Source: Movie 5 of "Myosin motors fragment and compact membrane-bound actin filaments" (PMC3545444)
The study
The authors build a cell-free "minimal actin cortex": actin filaments, stabilised with phalloidin, anchored to a glass-supported lipid bilayer through biotin and neutravidin. They add myofilaments (bipolar filaments, typically 500-600 nm long, assembled from rabbit skeletal muscle myosin II) and use TIRF microscopy to study how individual myofilaments interact with membrane-bound actin. There are no cells.

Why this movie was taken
It compares single myofilaments at two ATP concentrations, and was used for tracking. Alexa-647 labelled myofilaments were added to cortices of medium actin density. Left panel: low ATP (1 µM). Right panel: high ATP (4 mM). A white bar separates them. The frames look like one greyscale channel, with bright spots on a dark background; the caption names only the myofilament label, so the actin is probably not displayed, but this is not stated. One frame every 300 ms, 200 frames, about 1 min; a clock in seconds is printed at top left. Scale bar 5 µm.

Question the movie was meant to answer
Does ATP concentration affect how myofilaments bind to and move on membrane-bound actin filaments, and if so, how?

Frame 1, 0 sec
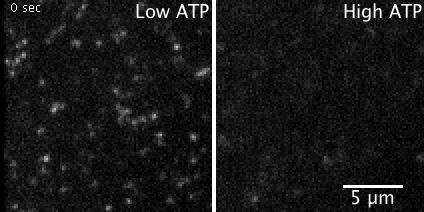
The system is a cell-free cortex: phalloidin-stabilised actin filaments are tethered through biotin-neutravidin to a fluid lipid bilayer, with myosin II myofilaments added from solution. Each myofilament is bipolar, with many heads at both ends. From other work, a head grips actin strongly after releasing phosphate, makes its stroke, loses ADP and stays locked in rigor until a new ATP detaches it. At 1 µM ATP that wait should last around a second; at 4 mM it falls below a millisecond, leaving skeletal heads attached for only a small part of each cycle. The experiment therefore probes how head kinetics set the binding and travel of a whole myofilament on actin that can itself slide in the membrane.

At low ATP, dozens of labelled myofilaments already sit in the TIRF layer, probably held on actin by several heads at once. Some line up in rows or streaks a few micrometres long, longer than one myofilament, so several probably share an actin filament or bundle that is not displayed. At high ATP only a few faint, blurred spots appear, as expected if myofilaments bind briefly or move within an exposure. Fewer myofilaments in that sample could look the same, and one frame cannot show movement.

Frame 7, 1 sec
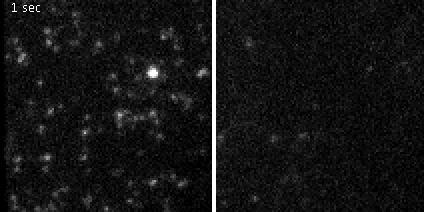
Myofilaments at 1 µM ATP remain held on actin while some shift or turn over. The curved row in the middle of the cortex persists across the whole interval, about 1.8 s by frame interval, with only modest rearrangement, which supports several myofilaments sharing one hidden actin track. Each head probably waits in rigor about as long as this interval, so with many heads per myofilament some are always attached, and the slow cycle limits travel. Other myofilaments appear or vanish within a frame or two. The very bright one is newly arrived and is probably an aggregate or cluster from solution.

At 4 mM ATP, most myofilaments change place or disappear between frames. One, visible in just two consecutive frames, may have moved about 1 µm in 300 ms, near known skeletal gliding speeds, but two positions cannot separate sliding from diffusion or a second arrival. The rapid turnover makes brief binding a likelier cause of the sparse signal. One faint myofilament stays put, perhaps stuck by inactive heads.

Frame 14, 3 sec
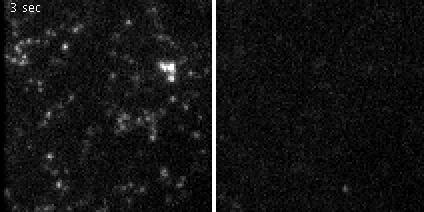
Myofilaments at 1 µM ATP keep outlining hidden actin tracks while their positions along those tracks change. The central row persists for another 2 s, and by the end its right arm extends downward. Other myofilaments now form a diagonal line and a curved chain near the left edge. Myofilaments could be sliding, exchanging with solution, or riding on actin that bends in the fluid membrane; these frames do not separate the three. Slow ATP-driven release probably keeps enough heads bound to sustain this occupancy.

The bright cluster jumps in different directions between frames and vanishes, and a multi-lobed one then appears. This suggests loosely held or diffusing aggregates, not steady travel on actin.

At 4 mM ATP, most myofilaments still last only one or two frames. One, probably the stationary myofilament noted earlier, holds its place for over a second and then disappears. It therefore need not have been permanently stuck, although bleaching could also explain the loss.

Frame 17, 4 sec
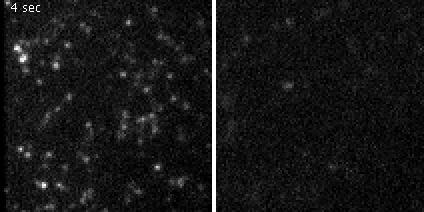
Actin-bound myofilaments at 1 µM ATP keep the same tracks occupied while their arrangement along them changes. Over about 0.9 s, the central group resolves into an arch with two arms, and a gap then opens along its top. The diagonal line stays in place as its bright points shift. Large-scale bending of that actin is therefore unlikely to explain these changes, leaving sliding or exchange with solution. Two isolated myofilaments beside the arch barely move in any frame, as expected if rigor heads hold them on actin.

The curved chain near the left edge thins into two brighter foci. Myofilaments may be gathering at a filament end or crossing, but losses plus new arrivals could look the same. The multi-lobed cluster is gone within one frame, so it was probably never firmly bound.

At 4 mM ATP, almost no myofilament can be matched from frame to frame. The last frame contains a few more blurred ones, within the usual fluctuation, consistent with visits of about 300 ms or less.

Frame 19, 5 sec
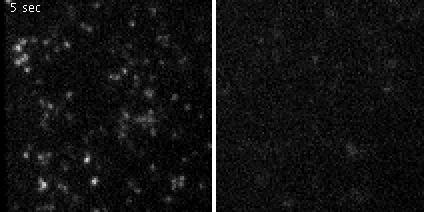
Actin-bound myofilaments at 1 µM ATP rearrange over about 0.6 s without emptying their main sites. The diagonal row loses its straight outline: its upper myofilament stays put, the middle thins, and by the end the lower part is a forked group with members off the original line. Myofilaments may have landed on a crossing filament, or motors may have bent or shifted the actin, so my earlier argument against bending no longer holds for this track. The arch keeps both arms while the space between them refills.

The two foci near the left edge resolve into about four neighbouring spots. They therefore probably contained several myofilaments, and this partial spreading argues against a tightening pile-up. Elsewhere, one bright myofilament disappears within a frame, while two new bright ones last through the next, so low ATP does not guarantee long binding.

At 4 mM ATP, even the clearest myofilament is gone one frame later, again consistent with brief binding.

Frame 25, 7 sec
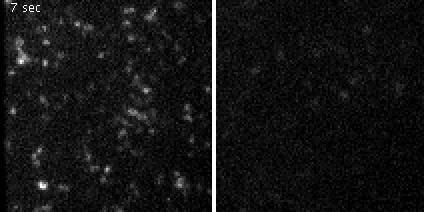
Myofilaments at 1 µM ATP are now redistributing among actin tracks, with some sites emptying and others filling over about 1.8 s. The two bright myofilaments noted last time shift position, dim and disappear within roughly 0.9 s. A curved chain then builds up near where they were, thins at its upper end and keeps its lower end occupied. Binding along one hidden filament, sliding toward its lower end, or the filament itself swinging into place could each produce this; the spots are too alike to track with certainty.

The forked group fades to a remnant, so low ATP does not keep every track occupied. The arch loses its outline to a short diagonal streak, suggesting that its actin was bent or its motors redistributed. In contrast, the cluster near the left edge and one bright myofilament low in the cortex persist throughout, probably held by many slowly released heads.

At 4 mM ATP, faint myofilaments still appear without a traceable path, consistent with brief binding.

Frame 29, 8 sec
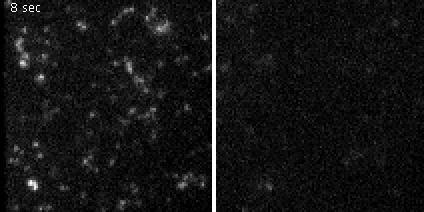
A myofilament at 1 µM ATP now moves while staying visible. The bright one low in the cortex shifts the same way in every frame, by about 0.8 µm in 1.2 s, while a faint neighbour stays put within about 0.1 µm, so stage drift is unlikely. It also lengthens along the way. I earlier described it only as held. With a stroke of roughly 10 nm and about a second in rigor, stepping should give only tens of nanometres per second, far slower than this. Its actin may instead be gliding or recoiling in the membrane and carrying it, few heads may be holding while it slides, or a second myofilament may have bound beside it as the first left.

Nearby, scattered myofilaments line up, and the diagonal row in the middle becomes an almost continuous streak, while the streak below it breaks into separate spots. New binding, sliding or straightening of the hidden actin could explain either change. A very bright cluster lasts one frame, again like an unbound aggregate. A group appears near that site two frames after it vanishes, so a direct link is doubtful.

At 4 mM ATP, faint myofilaments still come and go without a traceable path.

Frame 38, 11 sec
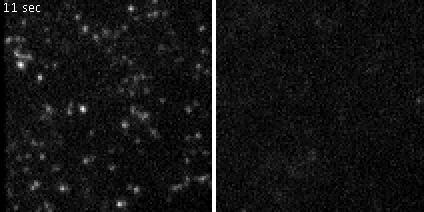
At 1 µM ATP, myofilaments on the central diagonal track scatter while others keep their hold. The streak breaks into separate spots within 300 ms, fans out sideways over the next second and ends as a faint, loose group. That spread is too wide for a single straight filament. Motors may have splayed, bent or broken the hidden actin, or released it and rebound neighbouring filaments. The group just below persists, switching between arch and diagonal.

One isolated myofilament beneath the cluster near the left edge stays put for the whole 2.7 s, consistent with several slowly released heads. The bright one low in the cortex dims and stays near the site it reached, wandering by only about 0.2 µm, so its shift was a hop followed by a hold. Toward the lower right, clustered spots become a longer chain, probably outlining another track.

At 4 mM ATP, a bright myofilament or cluster can be followed over several frames, from just before this interval. It advances along a gently curved path by about 1.7 µm per frame, fades, then reappears further on and is gone. Around 5 µm/s fits fast gliding along actin, but an aggregate diffusing just above the membrane would look similar. Slower-turning, rigor-like binding remains scarce.

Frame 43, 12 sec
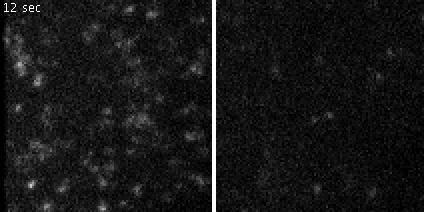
At 1 µM ATP, myofilaments keep their strongest attachment sites while weaker groupings rearrange. The isolated myofilament beneath the left-edge cluster holds its place for another 1.5 s, about 4 s in all, and another appears close beside it near the end. Several slowly cycling heads probably share that grip. In the cluster, the side arm draws inward over roughly 0.9 s; its motors may be travelling along actin into the cluster or pulling the filament with them. By contrast, the chain toward the lower right breaks up and mostly empties, and a bright myofilament left of the central group leaves its site within one frame. A dimmer one then appears nearby, but its identity is uncertain. The softened central group in the last frame is not evidence of further spreading, because the whole low-ATP image blurs.

At 4 mM ATP, one bright visit lasts a single frame, then several faint myofilaments appear, including a close pair possibly sharing one filament. None matches a preceding position, still favouring brief binding.

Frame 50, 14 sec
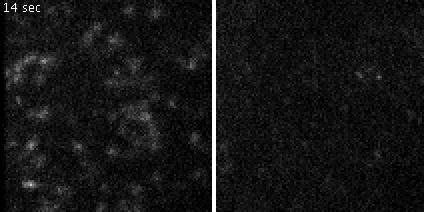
Myofilaments at 1 µM ATP keep occupying the same parts of the cortex over about 2.1 s, but their finer layout cannot be read safely. The whole low-ATP image stays softer than before, most strongly in the last two frames, so separate motors merge into haze. The left-edge cluster tilts and lengthens; two streaks lie there shortly before the end, then a nearly continuous arch 300 ms later. The hidden actin may have bent or swung, but new binding or the blur itself could have closed the gap. The central group looks wider, brightens at one point, then shows a curved arm; its widening is at least partly loss of focus, while its continued brightness shows that the attachments there survive. The bright myofilament low in the cortex stays at one site throughout, probably held by several slowly released heads.

At 4 mM ATP, most visits remain brief, but one faint myofilament keeps the same position in every frame, so my picture of uniformly brief, unmatchable visits was too absolute. Inactive heads or attachment to the glass could hold it, and its immobility does not look like ATP-driven travel. Another spot appears beside it near the end.

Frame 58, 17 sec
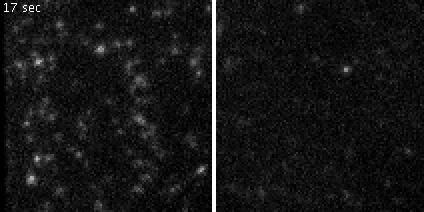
At 1 µM ATP, myofilaments in the middle of the cortex regroup from a loose, curved cluster into a long chain within about a second, then keep much of that chain occupied to the end. The hidden actin probably straightened, or myofilaments refilled one track or several end to end; the image also sharpens slightly, so part of the loose start was blur. A short side row later appears near its upper end. The left-edge arch instead breaks into separate spots, one of which brightens; motors may be gathering there, but a new arrival fits too. The bright myofilament low in the cortex still holds its site.

At 4 mM ATP, a newly arrived bright myofilament holds one position for about 1.5 s, another holds its own for about 0.9 s, and the faint stationary one noted before is still there. My emphasis on visits of 300 ms or less was therefore too strong. Opposing pulls by its two ends, actin sliding beneath it or inactive heads could keep a myofilament stationary. Binding remains much sparser than at low ATP.

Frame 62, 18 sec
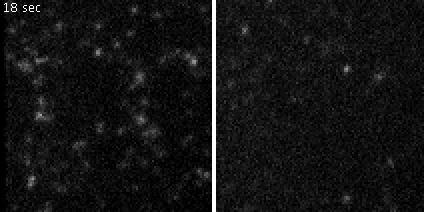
Myofilaments at 1 µM ATP gather into a compact group near the left edge, midway down the cortex. Separate spots first form a short arch, then its outer arm is lost and the rest brightens into a tight cluster within about 0.9 s. Motors may have travelled along their hidden actin until they met, or drawn filaments together through the fluid membrane; loss of outer myofilaments plus new binding could look similar. A short column then appears above it.

The central chain thins mainly at its ends while its middle foci stay occupied, so not every site on a track holds motors equally well. The bright myofilament low in the cortex still keeps its place.

At 4 mM ATP, the bright stationary myofilament, probably the one noted earlier, lasts another 1.2 s, and a second holds one site for about 0.9 s. Neither travels, so these longer stays may reflect inactive heads or glass attachment, while most other visits remain brief.

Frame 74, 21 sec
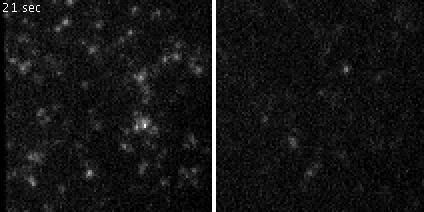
At 1 µM ATP, myofilaments link two of their steadiest sites in the middle of the cortex to a wider track. The upper focus stays occupied for the whole interval of about 3 s, while a line of motors builds from it toward the arc at upper right. The line is nearly continuous just before the end, then partly opens beside the focus as a short column appears below. These sites may be filament crossings where more heads find actin; binding along an existing filament or actin swinging into place could form the line. The lower focus brightens last, through gathering or new arrivals. The left-edge group loosens into neighbouring spots, so its compaction did not last. A very bright cluster visits only briefly, again like an unbound aggregate.

At 4 mM ATP, the stationary myofilament persists throughout, and a newly arrived second keeps its site for over 2 s. Neither travels clearly, so inactive heads or glass attachment remain likely, while most other visits stay brief.

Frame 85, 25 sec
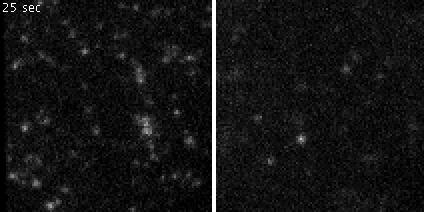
At 1 µM ATP, myofilaments keep both central foci occupied while the actin tracks around them lose and regain motors. The line from the upper focus toward the upper right opens. A loose group appears below and beside the lower focus, thins over the next 0.6 s, and is followed by a short downward tail. Crossing filaments probably let many slowly released heads share these foci; filament swinging and new binding could both explain the changing arms.

One myofilament beneath the lower focus shifts gradually toward it, by about its own width, which fits slow travel or being carried by actin. The bright one low in the cortex has dimmed to about half its earlier brightness and lies up to about 0.4 µm from its old position, so its site is still occupied, through partial release, bleaching or replacement.

At 4 mM ATP, the long-lived stationary myofilament remains. A very bright visitor appears beside it for two frames, the second about 0.9 µm closer, and leaves a weaker spot next to it; sliding at about 3 µm/s or a diffusing cluster would both fit. The second stationary myofilament is lost near the end, while another keeps one site for over a second and brightens without travelling. Stationary binding therefore recurs here, still probably through inactive heads or glass attachment.

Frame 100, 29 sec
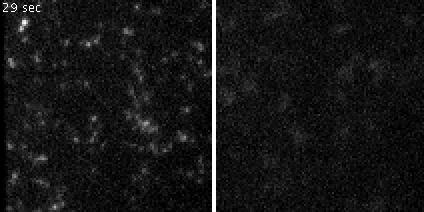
At 4 mM ATP, the stationary myofilaments appear to fade, but their attachments probably survive. From about 26 s the spots in that sample become broad and dim together, which is what loss of focus does, and faint, swollen signals recur at several fixed sites, including those of earlier stationary myofilaments. Release or bleaching of all of them is therefore not shown, and none slides away. Brief visits are also harder to judge while the image is soft.

At 1 µM ATP, myofilaments briefly rebuild the line from the upper focus toward the upper right, then it opens again. The upper focus dims over about 2 s to a loose column reaching toward the lower one, through release or spreading along actin. The lower focus stays occupied but tilts from near-vertical to diagonal, so its filaments probably swing as motors pull.

A very bright group appears near the upper left and stays for over a second, changing from a side-by-side pair to a short column. Bright clusters are therefore not always unbound, as I had suggested; this one is probably tethered by slowly released heads.

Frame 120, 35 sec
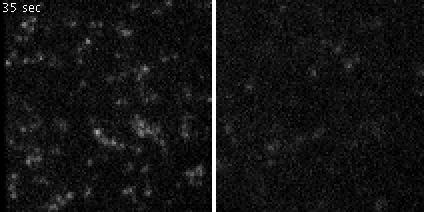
At 1 µM ATP, myofilaments hold the lower central focus for all 6 s while building a track beside it. The focus changes from diagonal to compact, briefly sprouts arms, then turns diagonal again with a downward tail. A few motors to its left join it through a curved chain at 32 s, form a separate row, then end as a bright, curved streak. From about 34 s the row's leading motor shifts about 1.3 µm toward the focus in 1.5 s with the next one close behind, so the row probably slides or is carried by hidden actin, while new binding lengthens it. Slow release probably lets the focus outlast these rearrangements. The bright upper-left group holds its site as a short column until about 33 s, then dims and spreads, which strengthens the case that it was bound.

At 4 mM ATP, the image sharpens again from about 34 s, and several myofilaments stand at fixed sites, some where stationary ones were seen before. Most of these attachments probably lasted through the soft period, although replacement at the same site is possible. One elongated spot keeps its place for about a second, and a faint diagonal line appears at the end, perhaps several motors on one filament or one smeared by fast sliding; a single frame cannot tell.

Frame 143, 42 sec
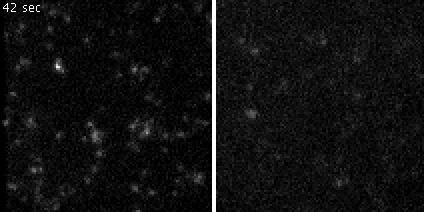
At 1 µM ATP, a bright myofilament or small cluster travels while bound. It appears near the upper left at about 40 s, covers about 1.6 µm in 1.8 s with uneven steps in nearly one direction, then slows and lengthens. Rigor-limited stepping should be far slower, so it was probably carried by moving actin or slid on few heads.

The bright, curved streak shortens within about a second to a compact group near its upper end. The upper group brightens briefly as the lower motors disappear, but most of the lower signal is lost outright, so release explains more than motors sliding inward or drawing actin in. The group thickens at 38 s, tilts diagonally and finally heads a descending chain. The lower focus flattens into an arch, then loosens into separate spots, while the upper focus and a lower-right group stay occupied, so slow release preserves sites as their layout changes.

At 4 mM ATP, the elongated spot keeps its site until about 38 s, and at least three other faint myofilaments hold fixed sites for most of the interval without travelling, probably through inactive heads or glass attachment. Brief, unmatched visits still make up the rest.

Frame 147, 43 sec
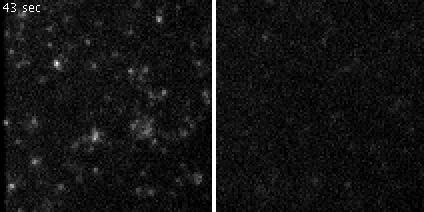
Myofilaments at 1 µM ATP tighten one focus while loosening its neighbour over about 1.2 s. At the newer, left focus, the one at the upper left closes on the centre within about 0.6 s, and the chain below empties. A faint arm then appears toward the lower left. Motors may have slid inward or pulled their hidden actin in, although release and new binding also fit. The lower central focus instead merges into a broad, hazy patch, so its motors probably spread over several filaments or jitter during each exposure. The paired upper focus stays occupied throughout. The very bright cluster, which travelled into place just before, creeps only about 0.2 µm further and stops. More heads probably locked onto actin, or it reached a filament end or crossing.

At 4 mM ATP, the brightest myofilament is lost within a frame, and a much brighter visitor lasts only one. Two faint ones recur at sites they have held for several seconds, and a weak diagonal streak appears at one of them. This could be sliding or a second arrival, but is too faint to tell.

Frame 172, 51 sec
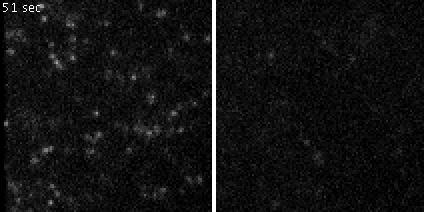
Myofilaments at 1 µM ATP loosen two compact groups while keeping their sites. The very bright upper-left cluster holds its position to within about 0.1 µm until 47 s, loses about a third of its brightness within one frame, then lengthens from about 49 s into a short diagonal streak that separates into a row. It probably contained several motors, some of which were released or bleached while others spread, or bound anew, along one hidden filament. The left focus tightens further at 44 s, then breaks into scattered spots, so its compaction did not last.

The hazy lower central focus resolves into a ring of myofilaments that persists until about 48 s, then flattens to a diagonal streak and a ragged row. Looped or crossing actin, later bent or collapsed by its motors, fits better than the jitter I suggested. A myofilament between the two foci holds its place for about 4 s before dimming.

At 4 mM ATP, one faint myofilament holds a single site through the whole interval, and another from about 46 s onward, neither travelling, so persistent binding is rare there but not absent. Other visits remain unmatched.

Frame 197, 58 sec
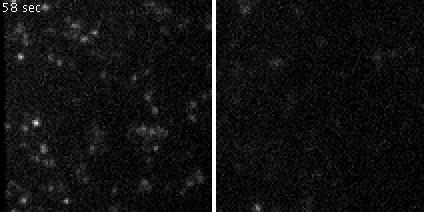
At 1 µM ATP, one myofilament or small group near the upper left now travels while bound and then locks. It lands at about 52 s, covers about 1.4 µm in its first 0.9 s, slows to another 0.5 µm over the next 2 s, then holds within about 0.1 µm and gains a neighbour. The lower myofilament of the upper-left diagonal row barely moves meanwhile, and one low on the left holds its site within 0.1 µm for the whole interval, so stage drift is unlikely. The opening run is much faster than slowly cycling heads should step; a newcomer gripping with few heads may slide or ride moving actin until more heads engage. Near the left edge, a pair of spots gives way to one about 0.6 µm further on by 56 s, through creeping or exchange. A much brighter myofilament then arrives at that site within one frame at the end.

The diagonal row thins to one motor, then regains a pair along its old line, favouring a lasting track that exchanges myofilaments. The left focus fades to haze, while the lower central focus persists as a ragged row.

At 4 mM ATP, two faint stationary myofilaments keep their sites until about 54 s and are then lost. Most other visitors remain sparse and brief.

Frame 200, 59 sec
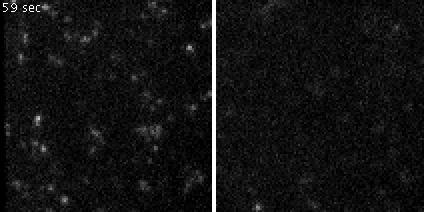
At 1 µM ATP, a newly bound myofilament shifts soon after landing. The bright one near the left edge, which arrived at 58 s, moves about 0.3-0.4 µm toward the upper-left myofilaments over 0.9 s and stretches along that direction. Steady myofilaments nearby rule out stage drift. This is again faster than rigor-limited stepping should be, so carriage by moving actin, sliding on few heads or a second myofilament binding beside it are likelier than a steady walk.

The upper-left row briefly fills into a curved arc, then separates. The left focus, which I described as fading to haze, regains a diagonal streak, so its actin had not necessarily lost its attachments. The lower central row persists while its right end thickens, through gathering or new binding.

At 4 mM ATP, one myofilament keeps its site throughout without travelling, perhaps through inactive heads, while other visits remain unmatched. The contrast endures to the end: slow release supports dense, persistent occupancy, whereas rapid release leaves mostly brief visits.

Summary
Bipolar myosin II myofilaments bind actin tethered to a fluid membrane. From other work, ATP detaches each head after its stroke, so scarce ATP leaves heads attached in rigor, while abundant ATP frees them within milliseconds. At 1 µM ATP, dozens of myofilaments occupied the cortex from 0 s, often in rows that probably outline undisplayed actin. Some sites held for many seconds while their arrangement changed: the central row became a long chain by 17 s, a left-hand group formed a curved streak by 35 s that shortened to a focus by 37 s, and the lower central focus spread into a ring, then a ragged row. Sliding, moving actin, release and rebinding probably all contribute. A few bound myofilaments moved in short runs and then held still (7-8, 40-42 and 52-55 s). At 4 mM ATP, binding stayed sparse and mostly lasted one frame, but a few myofilaments stayed still for seconds, from about 16 s until about 54 s, including a soft-focus period around 27-33 s.

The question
Partly. Binding differs clearly. By the same brightness criterion, about 48 myofilaments or clusters are visible per frame at 1 µM ATP and about 4 at 4 mM. A spot is found again at its place 300 ms later about 68% of the time at 1 µM (6% by chance) but 35% at 4 mM (2% by chance), and much of the latter comes from a few stationary ones. Slower head release explains this well, but one field per condition, with loading and display scaling unstated, cannot exclude unequal amounts. Movement is less clear. Most low-ATP myofilaments hold or exchange; a few run 0.8-1.6 µm at roughly 0.7-1.5 µm/s and then stop. That is faster than stepping limited by rigor release, which dominates velocity at low ATP in other work (PMC6050972), so gliding actin or weak holding is likely. At 4 mM, a few visitors shift about 1-2 µm between frames (near 1, 8-9 and 23 s), and passing spots have a near neighbour in the next frame about twice as often as expected. Fast sliding and diffusion remain indistinguishable at 300 ms per frame.

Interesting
1. At 1 µM ATP, a curved row of myofilaments shortens into a focus (35-37 s). Most of the lost end simply disappears, so release explains more than compaction, though some motors may gather. In another movie of this study with actin shown, one myofilament creeps along a filament for over 90 s while actin piles up at it, so compaction is possible but was much slower there. Low ATP also speeds actin breakage by myosin in other work (PMC4995457). Two-colour TIRF here would decide.

2. Some low-ATP myofilaments run for about a second and then lock in place. A newcomer may slide on few heads until more engage, or moving actin may carry it. The runs and stops are fairly sure, the cause a guess. Labelled actin, imaged faster, would separate them.

3. At 4 mM ATP, a few myofilaments stay still for seconds. Inactive heads, glass attachment or opposing pulls by the two ends could hold them. The stays are sure, the cause is not. Bilayers without actin would test glass attachment; removing ATP-insensitive "dead" heads by pelleting with actin and ATP (PMC6494787) would test the first.

